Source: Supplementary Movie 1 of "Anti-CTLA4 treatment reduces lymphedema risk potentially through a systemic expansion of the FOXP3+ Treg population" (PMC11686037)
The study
The authors test whether an antibody against the immune checkpoint protein CTLA4 affects secondary lymphedema, using melanoma patient records and a mouse-tail model. In female BALB/c mice, a 3–4 mm ring of tail skin is removed 2 cm from the tail base and the collecting lymphatic vessels are ablated. Antibody or control hamster IgG is injected on days 3, 6, 9 and 12.

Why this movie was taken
It is the control-treatment example (label "control") of a lymphatic transport test 2 weeks after surgery; a companion movie shows an anti-CTLA4 mouse. A near-infrared tracer, P20D800 (20 kDa PEGylated IRDye800), is infused into the skin near the tail tip, 5 µl at 0.5 µl/min for 10 min. The live tail is filmed through a stereomicroscope for 20 min, in a region about 1 cm distal to the surgical margin. Grey level shows tracer fluorescence. Single panel; printed clock in min:sec.msec; scale bar 1000 µm. The paper does not say which side of the frame faces the tail tip.

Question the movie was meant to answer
When, where and how does the infused tracer appear in this part of a control-treated tail?

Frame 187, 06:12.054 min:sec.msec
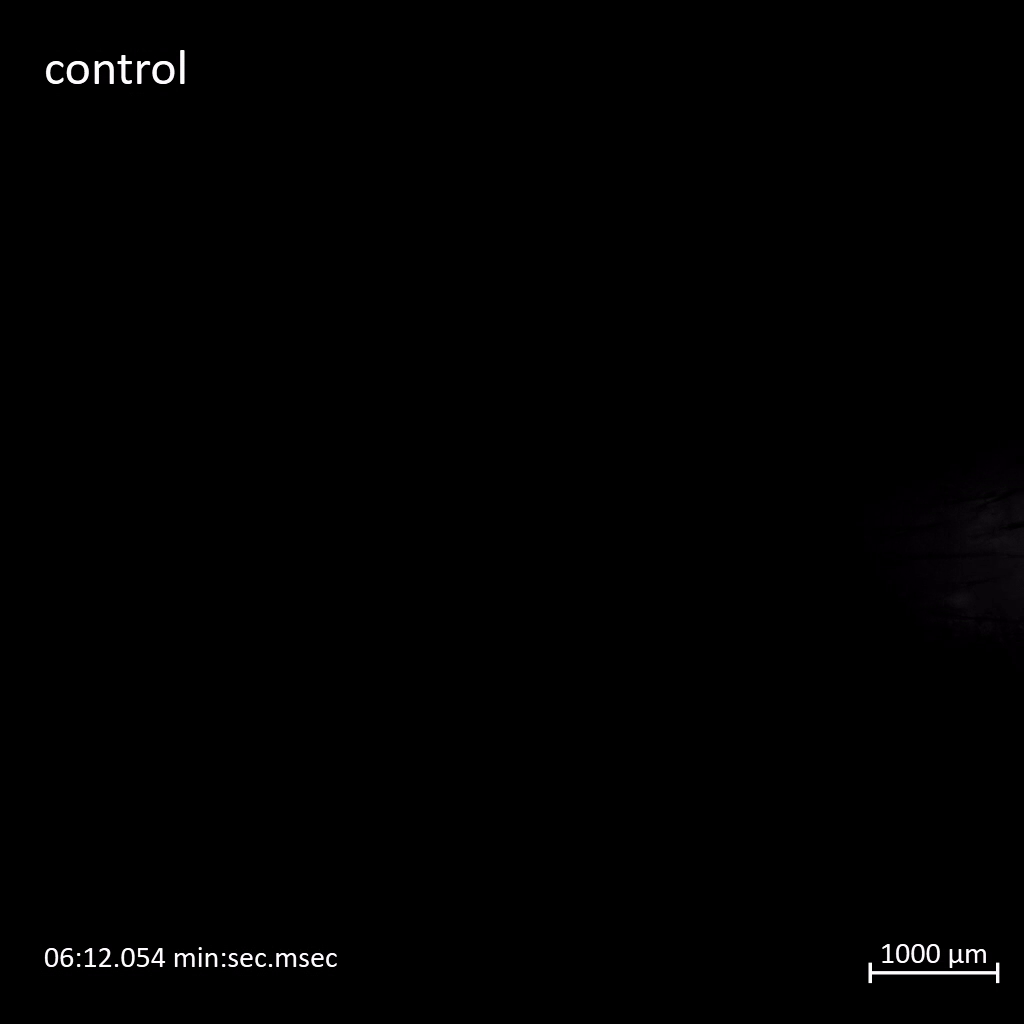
In the mouse tail, initial lymphatic capillaries form a meshwork in the dermis, where loosely joined endothelial cells let interstitial fluid and macromolecules in. This network normally drains into deeper collecting vessels beside the lateral tail veins, whose muscle contractions and valves move lymph toward the tail base. The surgery removed the skin network and the collectors upstream of the base, so lymph from the distal tail must find another way past the gap. P20D800 tests this: a PEG tracer this large is taken up mainly by lymphatics rather than blood capillaries, so its fluorescence reports where lymph goes.

No tracer is detectable here for almost six minutes; signal first appears at about 5:54, and by 6:12 it is a very faint tongue reaching about 1.2 mm into the field from one edge, presumably the tail-tip side. Diffusion over minutes would cover only a fraction of a millimetre, so lymphatics probably carried it most of the way from the tip. No discrete collector or capillary mesh is resolved; the diffuse glow could be tracer in superficial capillaries, leakage into the dermis, or light scattered from a brighter source outside the field. The thin dark streaks are probably tail hairs blocking the light. The tongue is still too new to show pumping.

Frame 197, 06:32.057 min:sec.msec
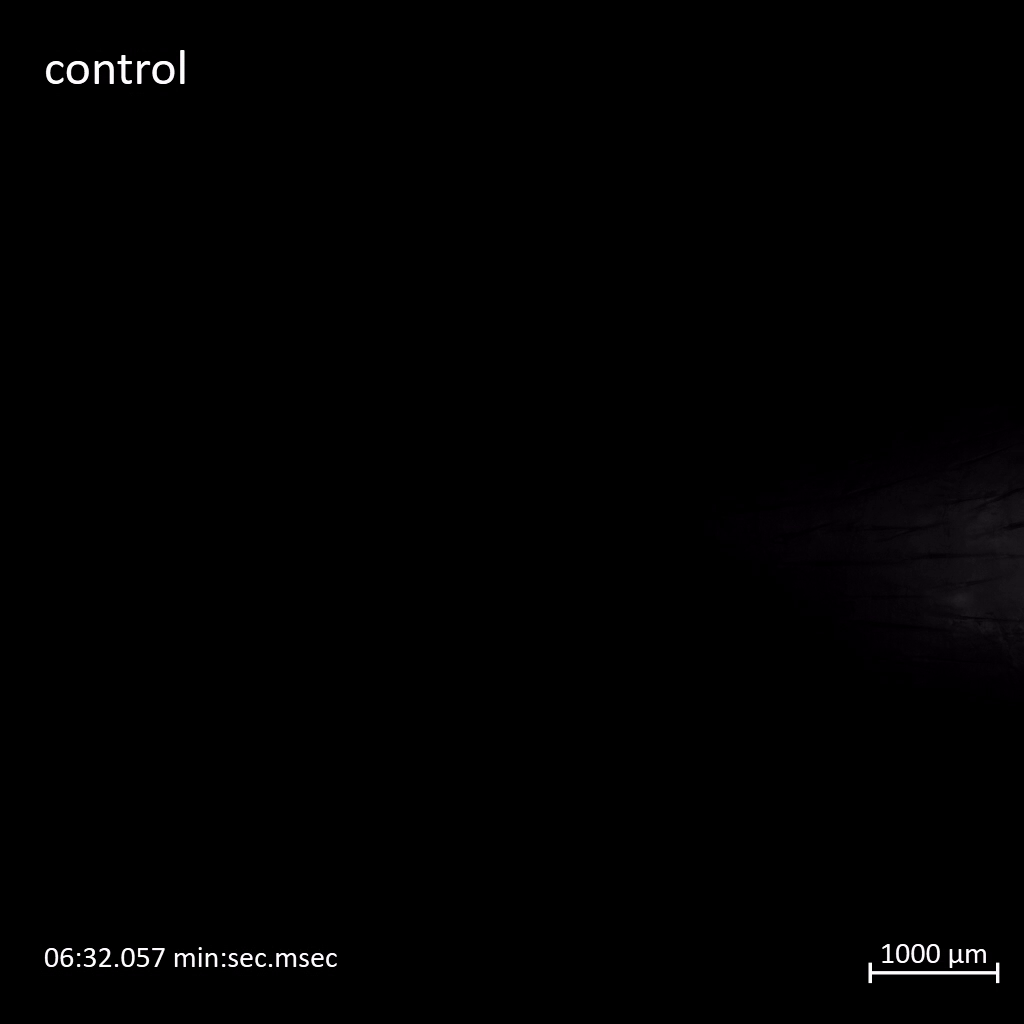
Tracer-bearing lymph is now probably advancing through this stretch of tail: the labelled region's tip reaches about 2.4 mm into the field, up from 1.2 mm twenty seconds earlier. It kept extending through the interval, slowing somewhat near the end, and the tissue behind it brightened and widened as the tip-side infusion continued.

A 20 kDa PEG would diffuse only some tens of micrometres in 20 s, so fluid flow is the better explanation. The apparent speed, about 60 µm/s, is probably an overestimate, because a rising signal also carries the visibility limit, including any light scattered from deeper or more distal tracer, forward.

The broad, tapering wedge without a resolved vessel fits filling of the superficial dermal network, but a deep collector blurred by skin remains possible. The bright focus stays fixed while intensifying, so it is probably a local tracer pool rather than a travelling lymph packet. No surge-and-retreat cycle is evident, so collector pumping is not demonstrated.

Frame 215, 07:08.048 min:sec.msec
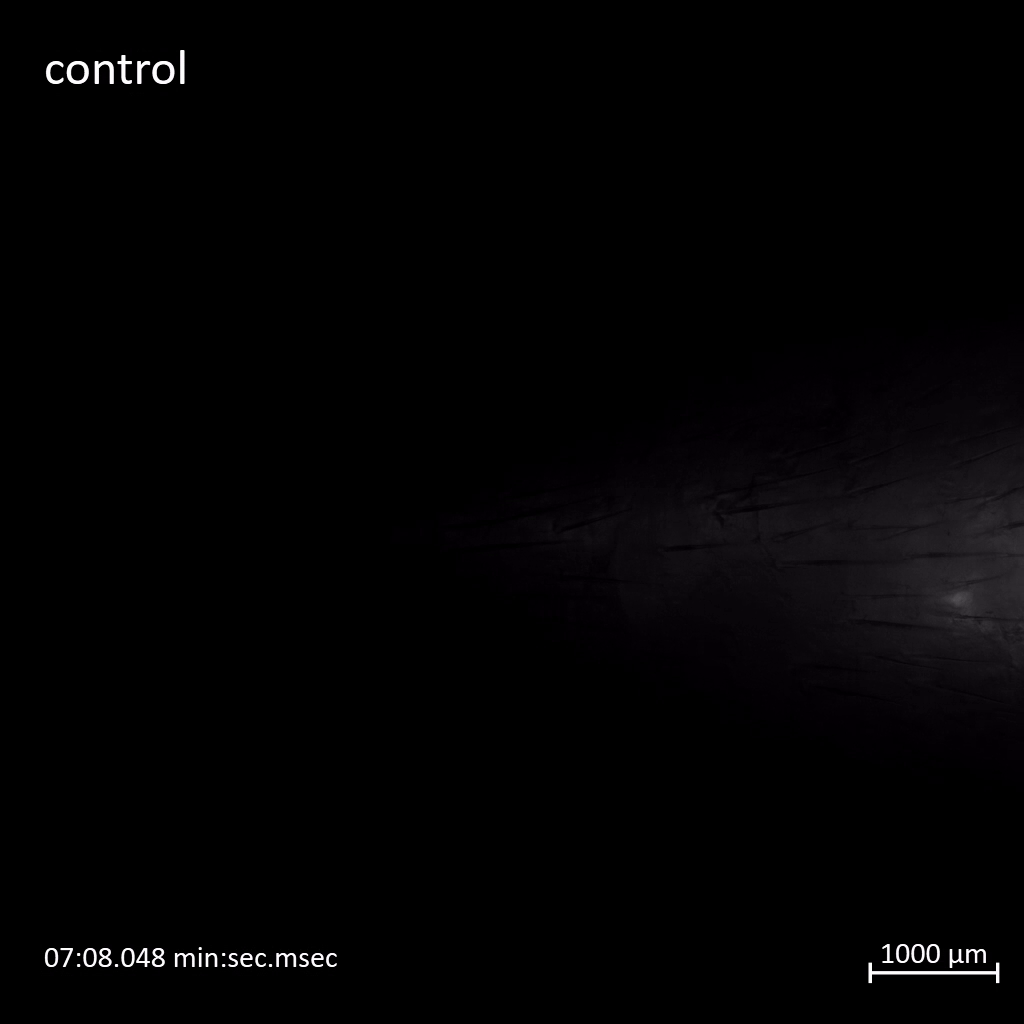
Tracer-bearing lymph probably continues to advance toward the injury: the labelled tip now lies about 4.5 mm into the field, up from 2.4 mm, and the skin behind it is brighter. The average is about 60 µm/s over 36 s, the same as in the previous interval, so the slowing noted earlier did not last. Diffusion cannot explain such an advance, though rising signal still exaggerates the speed.

This pace weakens the earlier preference for superficial filling alone. In uninjured mouse tails, flow in the superficial network was measured at only several µm/s, so a deeper, faster vessel may be carrying tracer and either feeding the dermis or shining through it. Infusion pressure could also speed superficial filling.

The signal behind the tip is slightly patchy, hinting at uneven filling, but no vessel or mesh is resolved. The bright focus again brightens in place, supporting a local pool. These frames show no pumping, and the tracer has not crossed this field.

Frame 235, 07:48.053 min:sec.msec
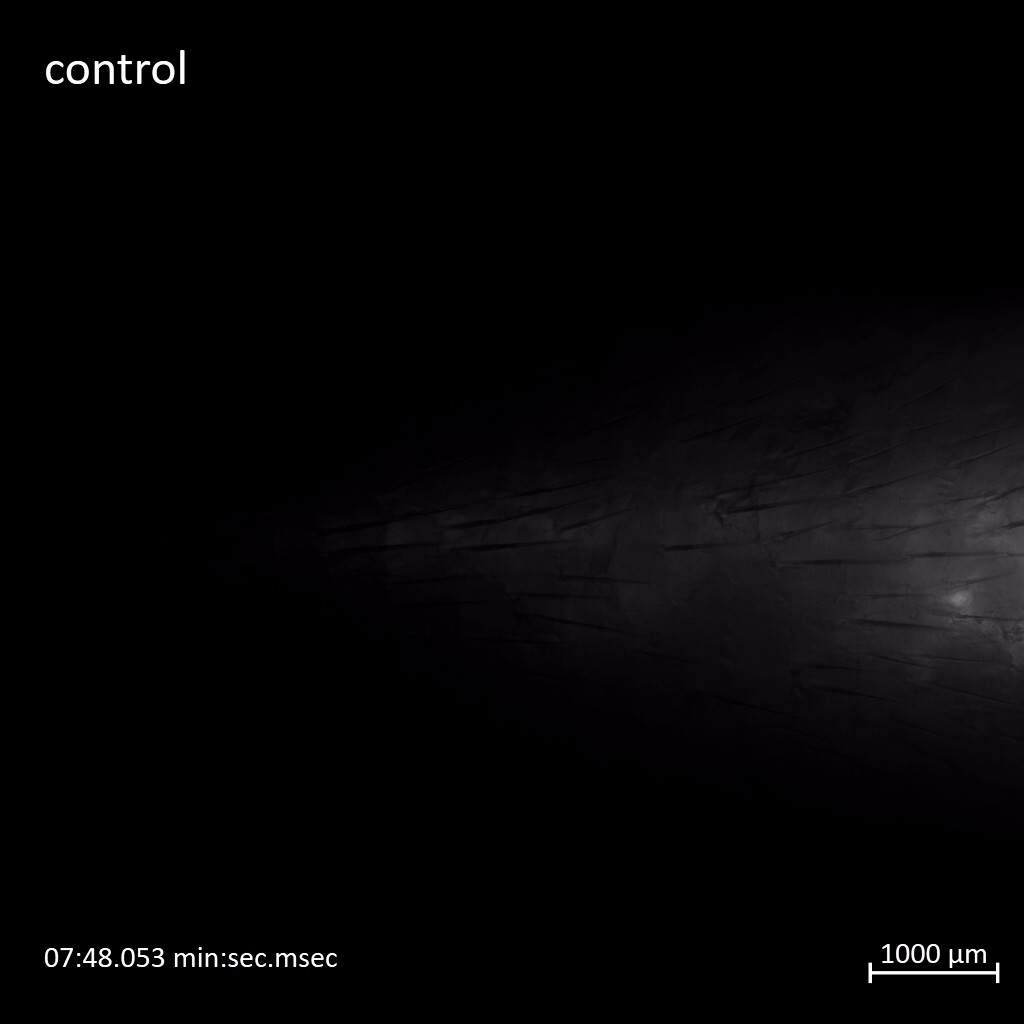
Tracer-bearing lymph probably keeps moving toward the injury, but the labelled edge advances more slowly: it reaches about 6.2 mm into the field, up from 4.5 mm, or roughly 40 µm/s over 40 s, about two thirds of the previous pace. Spread into side channels, leakage into the dermis or rising resistance could cause this, but so could dilution of the leading tracer below visibility, so the true lymph speed may be unchanged.

The signal also widens across the tail and brightens throughout. Fixed brighter patches with straight borders now stand out near the leading end, while some skin behind them stays darker. Signal this far from the entry side makes light scattered from a single distal source a weaker explanation and suggests tracer has really arrived there. The patches have the shape of tail scales, around which superficial lymphatic capillaries are known to form a mesh, but whole scales look bright rather than their outlines, so uneven skin transparency could also produce them.

No collector is resolved, and without surge or retreat pumping remains undemonstrated. Tracer has not visibly crossed the field.

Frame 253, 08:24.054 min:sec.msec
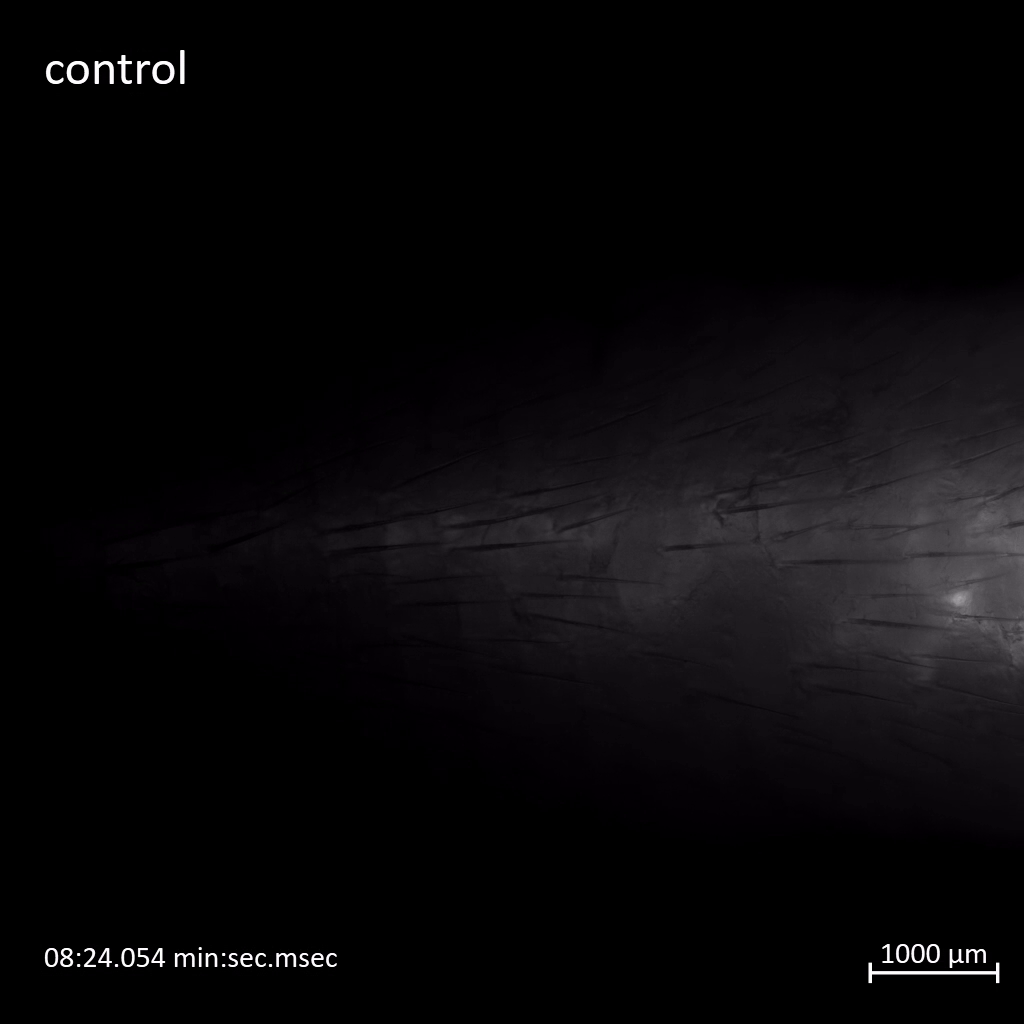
Tracer-bearing lymph probably continues toward the injury, with the faint leading tip now about 7.5 mm into the field, up from 6.2 mm. That is roughly 37 µm/s, close to the last interval's pace, so the slower advance persists without stopping. Tracer has now nearly spanned the visible length, although rising signal still carries the apparent edge forward.

The labelled skin also brightens on both flanks, reaching about 4 mm across at the presumed distal end, probably close to the tail's full visible width. The middle still leads, which suggests an axial route that spreads tracer sideways, but a visibility gradient across the curved tail would look similar.

A patch of skin about 1 mm across is darker than its surroundings, yet it brightens by the same proportion as they do, staying at about 0.7 of their level. Thicker or more opaque overlying tissue would do this, and so would a sparser set of lymphatics filling on the same schedule; late filling is not shown. The bright focus stays in place, and steady brightening without retreat gives no evidence of collector pumping. Passage across the surgical gap cannot be judged here.

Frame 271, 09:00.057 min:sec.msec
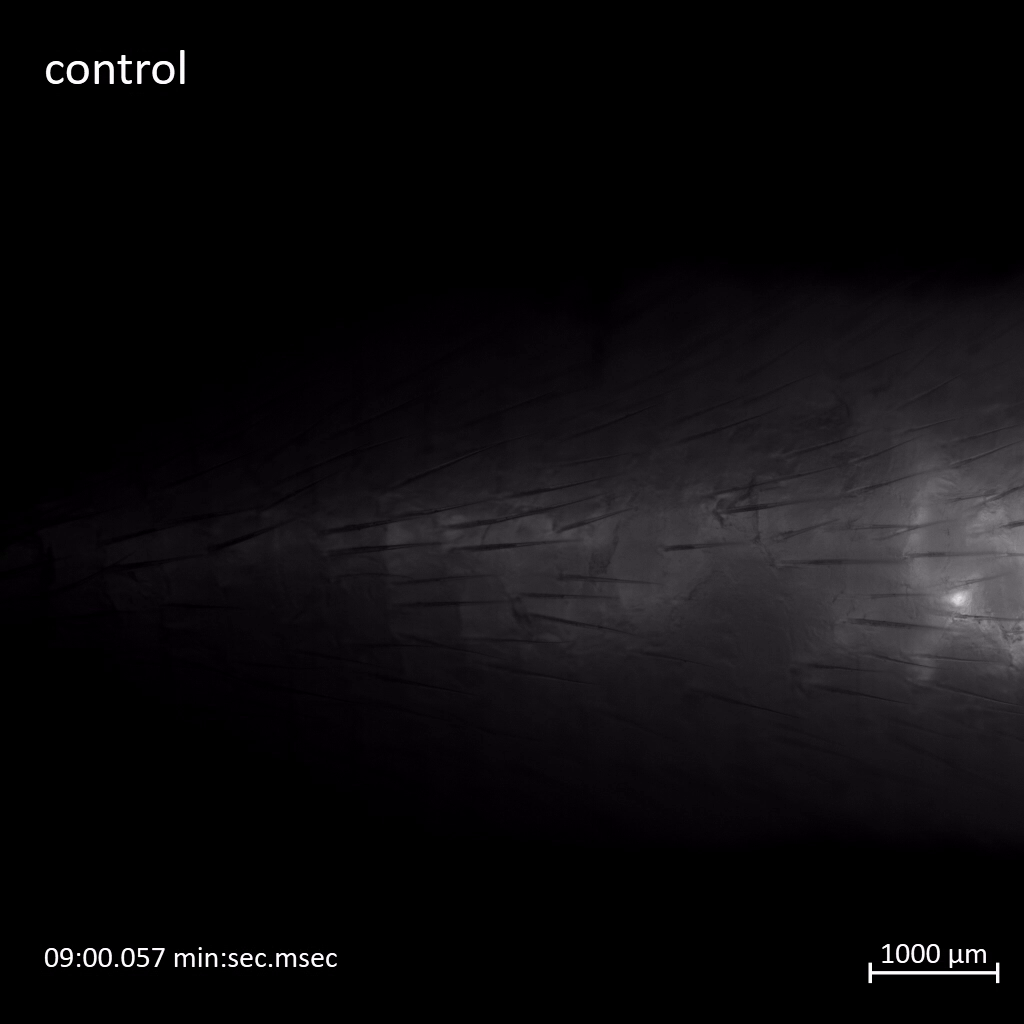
Tracer-bearing lymph has now probably spanned this whole stretch of tail: the faint leading signal reached the field's far limit, about 8 mm from where it entered, at about 8:40, so its speed can no longer be followed. Tracer keeps accumulating behind it, since the labelled skin brightens most at the presumed distal end rather than clearing.

There, a band about 0.2–0.3 mm wide and nearly 2 mm long gradually stands out across the tail axis, beside the bright focus. Mouse tail scales lie in rings, and the superficial lymphatic capillaries are known to run around them, so circumferential segments of that mesh, or dermis next to them, are probably filling sideways. This strengthens the case for superficial involvement, though thinner skin between scale rows could also reveal deeper tracer as a band.

The darker patch keeps the same proportion of its neighbours' brightness, and the focus brightens in place. The rise is steady without retreat, so pumping remains undemonstrated. Lateral filling could reflect obstructed drainage downstream, at the gap, but this view cannot show that.

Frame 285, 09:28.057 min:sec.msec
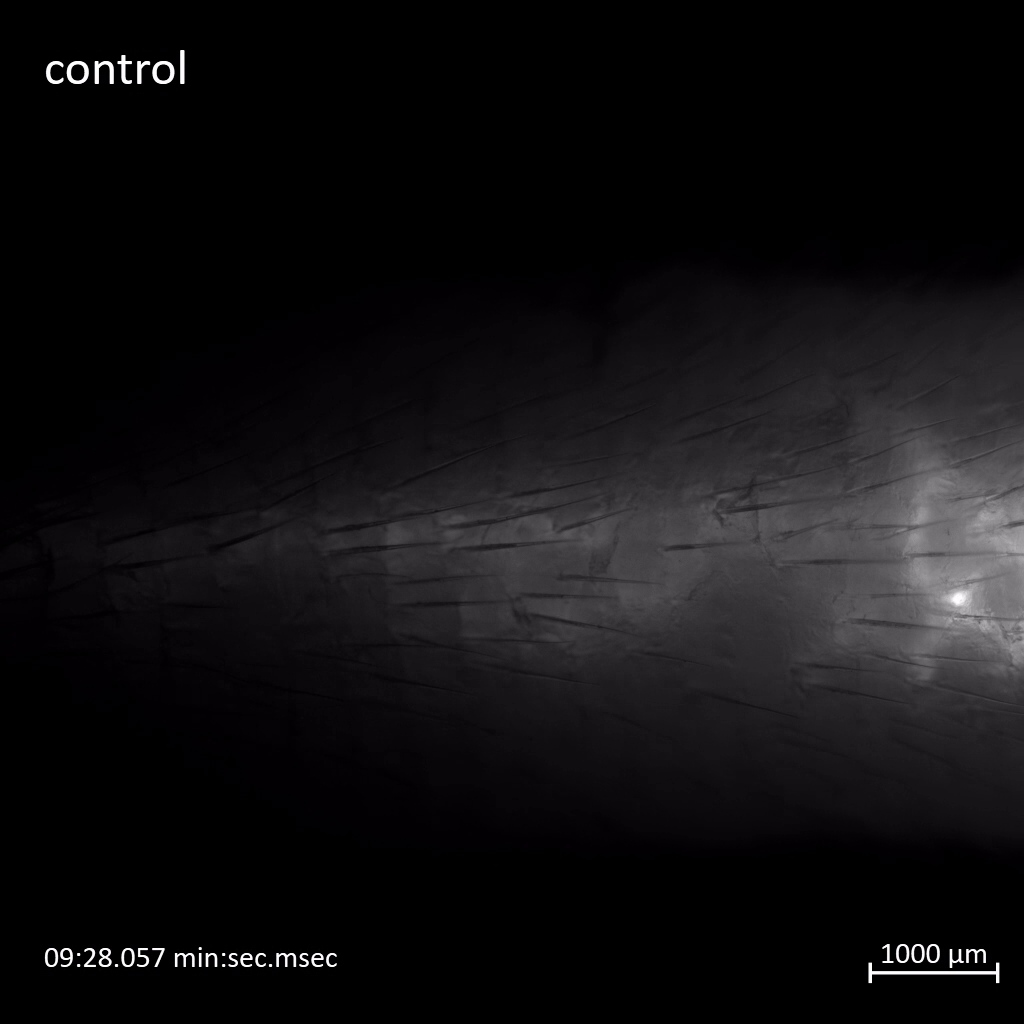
Tracer now loads this stretch of tail more heavily rather than extending a visible front. Over 28 s, the skin nearest the injury brightens from barely detectable to a continuous faint signal across the field's far limit, so tracer probably continues beyond view, though scattered light may add to it. Delivery from the tip still seems to exceed clearance: the presumed distal end stays brightest, and both flanks gain signal.

The transverse band strengthens in place without travelling toward the injury. That fits a fixed anatomical segment, such as superficial capillaries or dermis along a scale row, filling with tracer, rather than a moving lymph packet; a thin-skin window over deeper tracer would look the same. The darker patch brightens by about a quarter, in step with its neighbours, and keeps its outline, which fits overlying tissue masking the same tracer, or fewer lymphatics filling on the same schedule.

The gain is gradual, with no visible surge and retreat, so pumping is still undemonstrated. Accumulation alone cannot separate impaired drainage from continued infusion.

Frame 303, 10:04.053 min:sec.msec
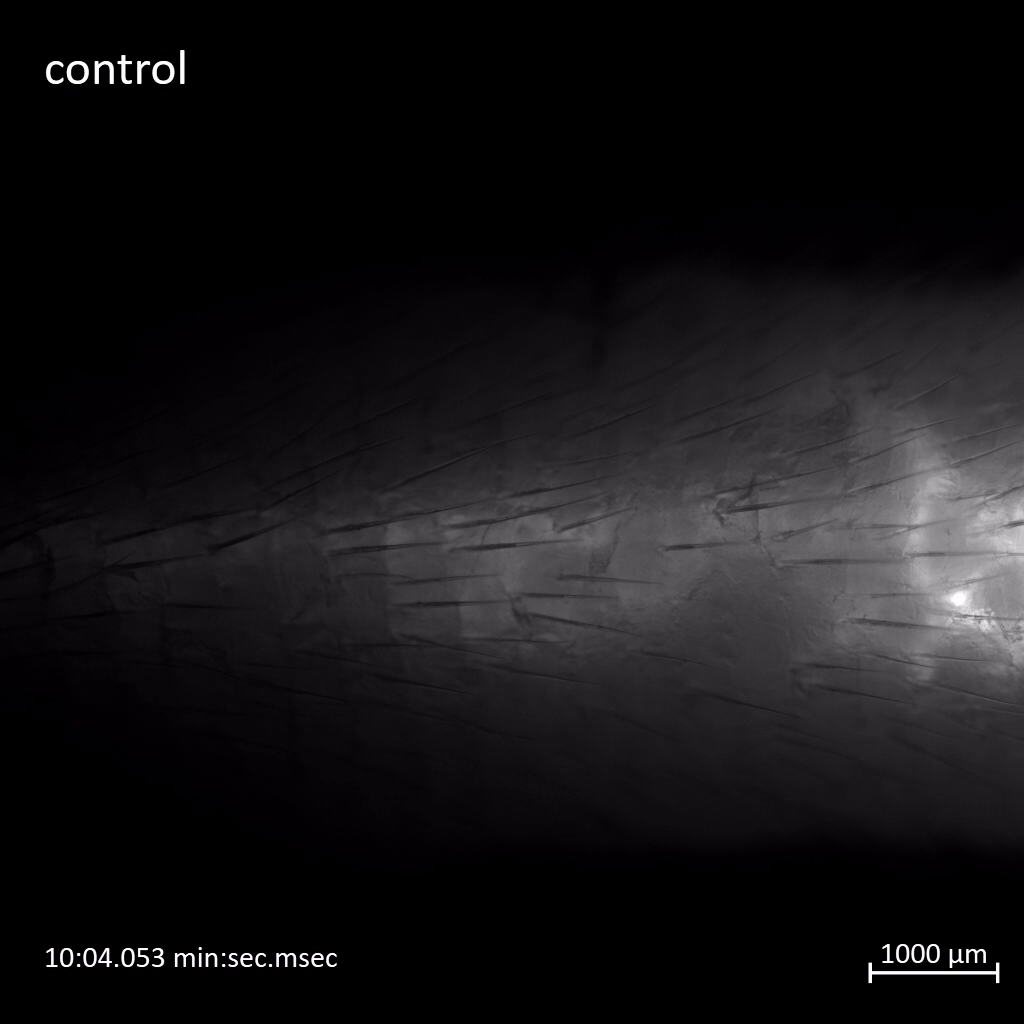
Tracer keeps accumulating in this stretch of tail, and the labelled zone now broadens most clearly near the injury. The skin at that end brightens and its signal widens across the tail from a narrow tongue, as happened earlier nearer the tip. Lymph is therefore probably still arriving and spreading into neighbouring superficial capillaries or dermis, though a rising signal also makes faint flanks visible without new sideways flow.

The distal end stays brightest, and the transverse band, focus and darker patch hold their positions, so no new route or discrete collector emerges. The gain is gradual, without surge and retreat, leaving pumping undemonstrated.

If the clock began with infusion, the 10 min delivery has just ended. Tracer should still arrive from the tip depot for a while, so continued brightening is not yet evidence of poor clearance; later frames can test whether signal plateaus or falls.

